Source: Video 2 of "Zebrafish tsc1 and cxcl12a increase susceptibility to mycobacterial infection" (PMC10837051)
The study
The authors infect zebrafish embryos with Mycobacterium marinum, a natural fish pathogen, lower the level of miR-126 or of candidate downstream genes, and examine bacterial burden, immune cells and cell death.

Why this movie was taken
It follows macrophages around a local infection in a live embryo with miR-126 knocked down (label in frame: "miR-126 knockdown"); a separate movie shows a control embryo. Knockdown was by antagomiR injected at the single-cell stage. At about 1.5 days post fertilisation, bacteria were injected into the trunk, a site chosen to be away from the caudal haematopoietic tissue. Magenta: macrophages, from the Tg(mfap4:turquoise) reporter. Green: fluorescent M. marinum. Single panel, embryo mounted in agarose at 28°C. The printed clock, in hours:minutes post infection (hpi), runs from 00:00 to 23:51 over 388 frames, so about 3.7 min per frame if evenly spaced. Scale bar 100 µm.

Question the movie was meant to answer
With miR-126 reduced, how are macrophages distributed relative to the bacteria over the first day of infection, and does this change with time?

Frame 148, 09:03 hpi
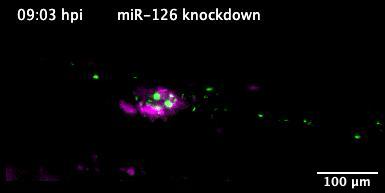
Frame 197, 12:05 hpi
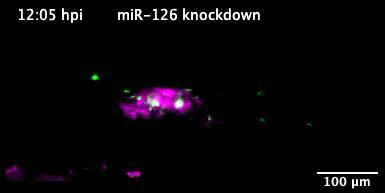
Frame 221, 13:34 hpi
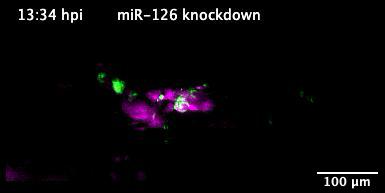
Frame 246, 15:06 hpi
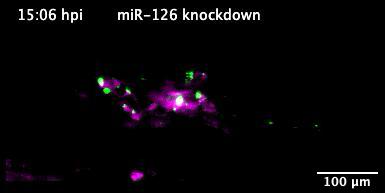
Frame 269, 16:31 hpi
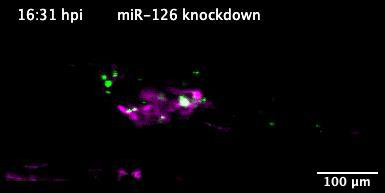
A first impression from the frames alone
One infection focus splits in two: the deposit is divided into two bodies that move apart inside the aggregate, and one is exported to the separate cluster. Seen in frames: the single bacterial mass resolves into two compact bodies (about 07:27 to 09:03). They separate from about 20 to 40 µm inside reporter signal by 12:05. The body nearer the separate cluster then breaks up and emerges (12:49 to 13:22). The other is displaced the opposite way by about 17:00, leaving two foci more than 100 µm apart. Inference: the aggregate acts as a splitting and dispersal device rather than containment, perhaps because two groups of infected macrophages pull apart. Zebrafish work already shows macrophages can spread mycobacteria, but division of a deposit inside a first-day aggregate is unusual. Overlap in depth and unlabelled phagocytes remain possible.

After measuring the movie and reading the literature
Clumped bacteria part, and some move away
In one live zebrafish embryo, a lumpy deposit of bacteria surrounded by immune cells came apart into two clumps over several hours, and roughly half of one clump then moved in about half an hour toward a second infection spot; what carried it cannot be seen.

What carried the bacteria, and whether depth misleads, cannot be tested here: the movie has no phagocyte membrane or neutrophil label, no z-stack and no photoconversion. The claim rests on one event in one knockdown embryo; the full sequence was absent in the one control.

Trunk-injected Mycobacterium marinum forms a bright deposit that macrophages surround over the first hours. The first reader saw one mass divide, with one half sent to a neighbouring cluster. Much of the movement is real, but the description needs correcting.

The deposit was never a single unit. It has several lobes from the first frame, and two touching lobes recur from about 04:15. A gap opens near 07:00. Separation grows from about 21 to about 42 µm by 11:20, as two clean lines in a kymograph. Tissue drift explains much of the right body's travel, but not the doubled gap.

Between 12:49 and 13:26 the left body breaks up and a compact piece moves stepwise toward the satellite at about 1.6 µm/min. The left region loses 59% of its green, and the exit region gains the equivalent of 47%. No other of 119 overlapping windows shows both changes, across 12 threshold and box settings. The left loss alone is not unique, and a fifth of it is not recovered. The piece stops about 26 µm short, fusing with the satellite only by about 15:13. A diffuse remainder may join the right body, but that signal fluctuates too much to be sure. The right body steps about 18 µm away around 16:45-17:05. The final distance is unremarkable: the satellite was already 130 µm away at 07:20.

The moving piece has little macrophage reporter, but so do stationary clumps, so the carrier is unidentified. Nothing shows macrophage groups pulling the deposit apart. In the control, the largest clump sheds a fragment without a dense aggregate, so shedding is not special to knockdown or aggregate.

The paper uses these movies for macrophage area at foci; Figs 7, 8, 9 and 10 do not plot deposit division or transfer. In review the authors call the videos as dynamic as later granulomas. The nearest paper opened describes dynamic early granulomas and phagocyte-borne spread, with egress unresolved. Two likely closer papers could not be opened.

Verdict: a real, partly misdescribed event, and one more example of known early mobility of infection foci.

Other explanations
1. Only pre-existing lobes drifting apart by growth or depth parallax: about 15%. For: lobes from the start; slow drift shared by a trail spot. Against: separation doubles beyond the drift, and the exit is fast and paired.
2. The mass beside the satellite came from another depth, or is a focus change: about 15%. For: sharpness jumps, incomplete signal recovery, and a spot at about (129,92) already outside at frame 204 that joins the piece. Against: stepwise travel in frames 209-219, before the jump at 221-222.
3. The aggregate actively splits the focus by macrophage groups pulling apart (the reader's inference): about 5%. For: the right body steps away at 272-278 while surrounding reporter signal reorganises. Against: lobes predate the dense aggregate; the control clump sheds a fragment without one. No force or boundary evidence.
Knockdown dependence: cannot tell; one embryo per condition with very different clumps and macrophage signal.

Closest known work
Nearest opened: PMC4779130 (review, passages). Same: early granulomas are highly dynamic and promote mycobacterial dissemination; macrophages leave the injected hindbrain carrying M. marinum; how they egress from granulomas is described as unresolved. Differs: passages read do not describe a deposit parting inside a first-day aggregate, or short-range movement between two foci. What is left as new is only that timed example.
PMC8055004 (opened, passages): same lab and trunk model; neutrophils associate with bacteria over 15-24 h. Differs: no deposit splitting found in passages read.
PMC5319838 (opened, passages): Mtb aggregates kill cultured macrophages in a cell-death cascade. Differs: in vitro; no focus-to-focus transport in passages read.
PMC4509513 and PMC524251 (search openings only): recruited macrophages take up infected dead ones; real-time zebrafish granuloma formation.
PMC3134310 and PMC3638950 (ids from memory): not in the open collection, so the closest primary papers remain untested.

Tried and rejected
Repeated or spliced frames: none. Focus jump at 221-222 as the cause of the exit: rejected, the exit precedes it. Tissue growth as the whole cause: rejected. First tracker merged both bodies and was discarded; after frame 210 the peak tracker follows the left remainder, so later L-R distances are not export distances. Low reporter in the moving piece as evidence for an unlabelled carrier: withdrawn, since stationary clumps read similarly low. Return of the remainder to the right body: kept only as possible. The '>100 µm split' as a measure: rejected, the satellite was already there.

